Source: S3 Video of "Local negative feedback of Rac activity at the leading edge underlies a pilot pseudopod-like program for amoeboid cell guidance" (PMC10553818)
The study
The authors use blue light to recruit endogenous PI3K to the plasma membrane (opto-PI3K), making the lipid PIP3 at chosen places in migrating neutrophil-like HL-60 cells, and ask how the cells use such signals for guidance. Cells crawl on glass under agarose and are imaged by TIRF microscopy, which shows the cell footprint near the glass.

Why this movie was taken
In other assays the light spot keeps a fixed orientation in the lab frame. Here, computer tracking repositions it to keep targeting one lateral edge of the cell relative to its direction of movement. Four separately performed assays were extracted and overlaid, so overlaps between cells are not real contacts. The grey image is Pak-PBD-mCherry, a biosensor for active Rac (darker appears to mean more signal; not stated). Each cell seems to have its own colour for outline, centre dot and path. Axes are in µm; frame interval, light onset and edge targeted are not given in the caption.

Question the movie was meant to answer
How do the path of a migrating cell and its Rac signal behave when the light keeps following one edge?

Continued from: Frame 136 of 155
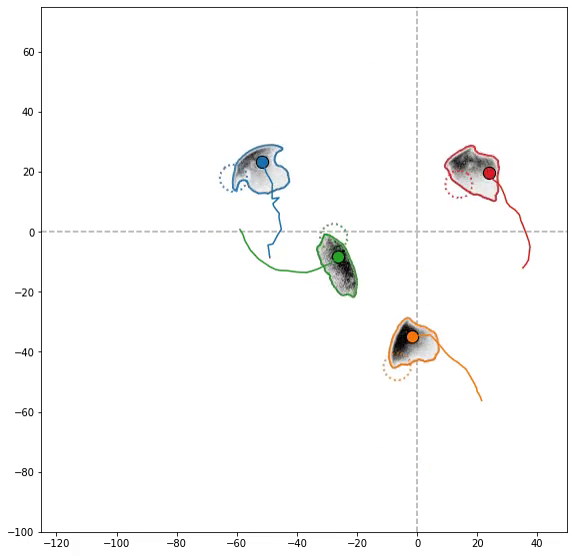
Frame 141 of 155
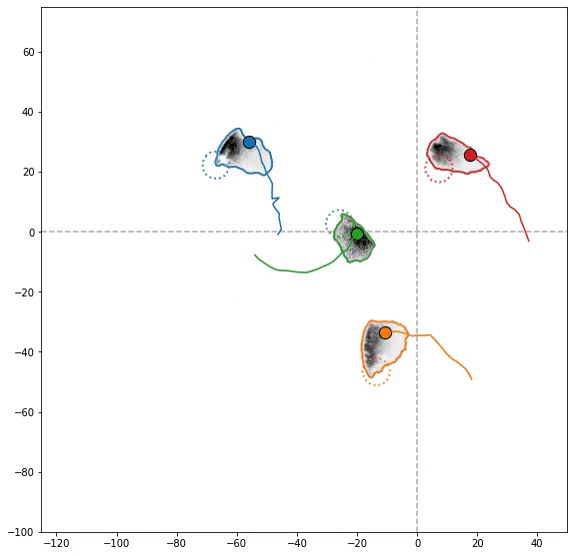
The cells now steer mainly by trimming their unlit sides, while Rac strength and turning again come apart. The compact cell loses its unlit front horn, the cleft behind its lit hook fills in, and Pak-PBD condenses into an intense zone at the narrowed front next to the spot. Its path veers further toward the light, so the established front has probably absorbed the hook instead of being replaced by it.

The weak-signal cell curves upward as its unlit end shortens, yet Pak-PBD stays densest on the leading, unlit side and paler in the lit corner. Contraction of that arm may help rotate the cell without moving peak Rac to the spot.

The previously straight cell shows the reverse: its lit corner lengthens, but its Rac band pales and its path merely holds level, so its turn has paused. The broad-fronted cell withdraws a small unlit horn, regathers its patchy Pak-PBD behind the front and draws its rear into a tail, and its path resumes a modest leftward veer.

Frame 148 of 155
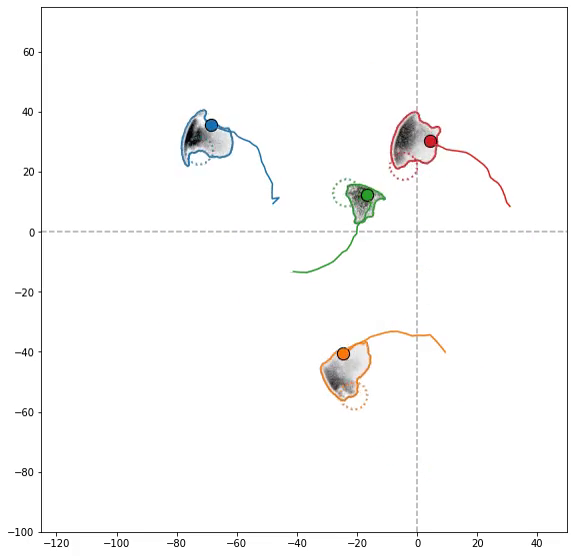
The previously straight cell resumes its turn as its Rac activity moves toward the light, so the halt in its turning was only a pause. Its Pak-PBD band, which ran along the whole leading margin, pales on the unlit side and gathers in the lit corner while the path bends obliquely downward. PIP3 probably biases where Rac feedback is renewed along this existing front.

The weak-signal cell turns to nearly straight up by another route: its dense unlit-side Pak-PBD zone fades, an unlit lobe is withdrawn, and a small, widened front re-forms with diffuse Rac. Losing the competing Rac zone may matter more here than gaining a strong one at the spot.

The broad-fronted cell clears its tail and fans out, and Pak-PBD extends down toward the lit corner, yet its path levels only briefly before tipping away from the light. In the compact cell, a hook enters the spot and vanishes; the Rac-rich front later widens into a new one, with the heading still oblique.

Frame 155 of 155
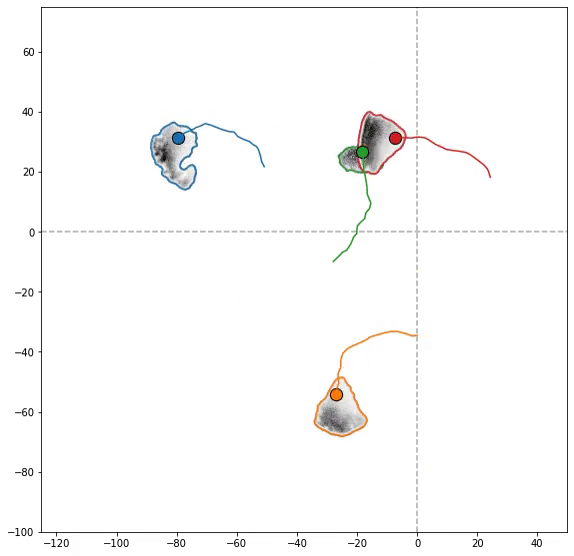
The cells lose their steering input here: the spots are last drawn in frame 150 and gone from frame 151, so stimulation has probably ended. Up to then, all four veer left. The compact cell tips obliquely downward, the previously straight cell swings to nearly straight down, the weak-signal cell bends slightly past vertical, and the broad-fronted cell levels, reversing its tilt away from the light. With the spots gone, their paths settle into roughly straight lines within a frame or two, as if turning needs continued PIP3 bias while existing polarity sustains travel. One model with a slow Rac inhibitor predicts instead that rotation outlasts the spot (PMC12874148), and five frames are too few to decide.

In the compact cell, the lit hook thickens and outlives the spot, becoming Pak-PBD-positive. Its intense band holds for about two frames after the light goes, then breaks into paler patches, as expected if PIP3 was supporting it, while the rear draws in. The previously straight cell retracts its tail into a fan with Rac at its front, and the broad-fronted cell keeps a strong leading Rac band. The weak-signal cell loses its lit lobe, then is partly hidden by overlap.

Overall, the cells steered repeatedly, though unevenly, toward the tracked flank, and their turning response did not wear out.

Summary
HL-60 cells crawl by keeping one Rac-active front that extends lamellipodia and a contractile rear. Light-recruited PI3K makes PIP3 at one flank, which probably biases where Rac feedback is renewed. Because the spot follows the cell, turning does not remove the bias.

The cells begin polarized (frame 1) and crawl up the axis together. Spots switch on at their left flank in frame 12, and a small Pak-PBD patch bounded by the spot is visible at once in the exposed cell. All four veer left by about frames 35–40, at different speeds, with pauses (71, 132) and temporary swings away from the light of about 30–40° (compact cell 45–50, broad-fronted cell 86–94). By the last lit frame (150), the weak-signal cell has turned through about two circles, the previously straight cell about one and a half, and the other two about one and a quarter, all in the same direction.

Steering usually came with rotation of the existing Rac-rich front while the unlit side or tail retracted. Side protrusions were mostly withdrawn, with a clear handover in the weak-signal cell at 86–94. Times are in frames, as the interval is not given.

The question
Partly to clearly. The movie clearly shows that cells keep turning toward a tracked flank: all four complete more than one circle (frames 12–150), and the response does not wear out. That does not exclude local adaptation. In companion movies, cells edge-lit in this way and then lit uniformly mostly turn away from the previously lit side, and a local Rac inhibitor has been proposed to explain this (PMC12874148). Circling may continue because the front keeps moving.

The Rac answer is less tidy. Pak-PBD often spreads or shifts along the front toward the light (55, 66, 104, 127, 148), but peak Rac need not sit at the spot (136, 141), strong Rac can accompany straight travel (71), and turns can proceed while Rac is fading or low (113–124).

Causality is limited. Only left-edge targeting appears, there is no unlit control, and the light-off window is five frames. An intrinsic turning bias is not excluded by these four cells; right-edge targeting, which the wider study also used (PMC12874148), is the needed comparison.

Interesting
1. A separate lit-side protrusion usually loses to the old front (35, 71, 132), yet one wins at 86–94. Fronts may compete through tension, which in neutrophils limits secondary fronts (PMC4900667), or through limited polarity components. I am fairly sure of the pattern, less of the cause, since lobes may lift from the glass. Test: measure membrane tension, alter it, and image whole cells in 3D.

2. The cell with initially weak, diffuse Pak-PBD turned most. A weaker front may be easier to redirect. Confidence is low: there are four cells, and biosensor expression may differ. Test: relate turning to expression-normalized Rac in many cells, with partial Rac inhibition.

3. The previously straight cell repeatedly loses much of its Rac signal. It rebuilds at the old end after the dips near frames 43 and 59, but toward the light after those near 101 and 122. Rear polarity may store direction for a limited time. Confidence is moderate for the events, low for the mechanism. Test: image RhoA or myosin with Rac, inhibit ROCK, and vary light timing during Rac dips.

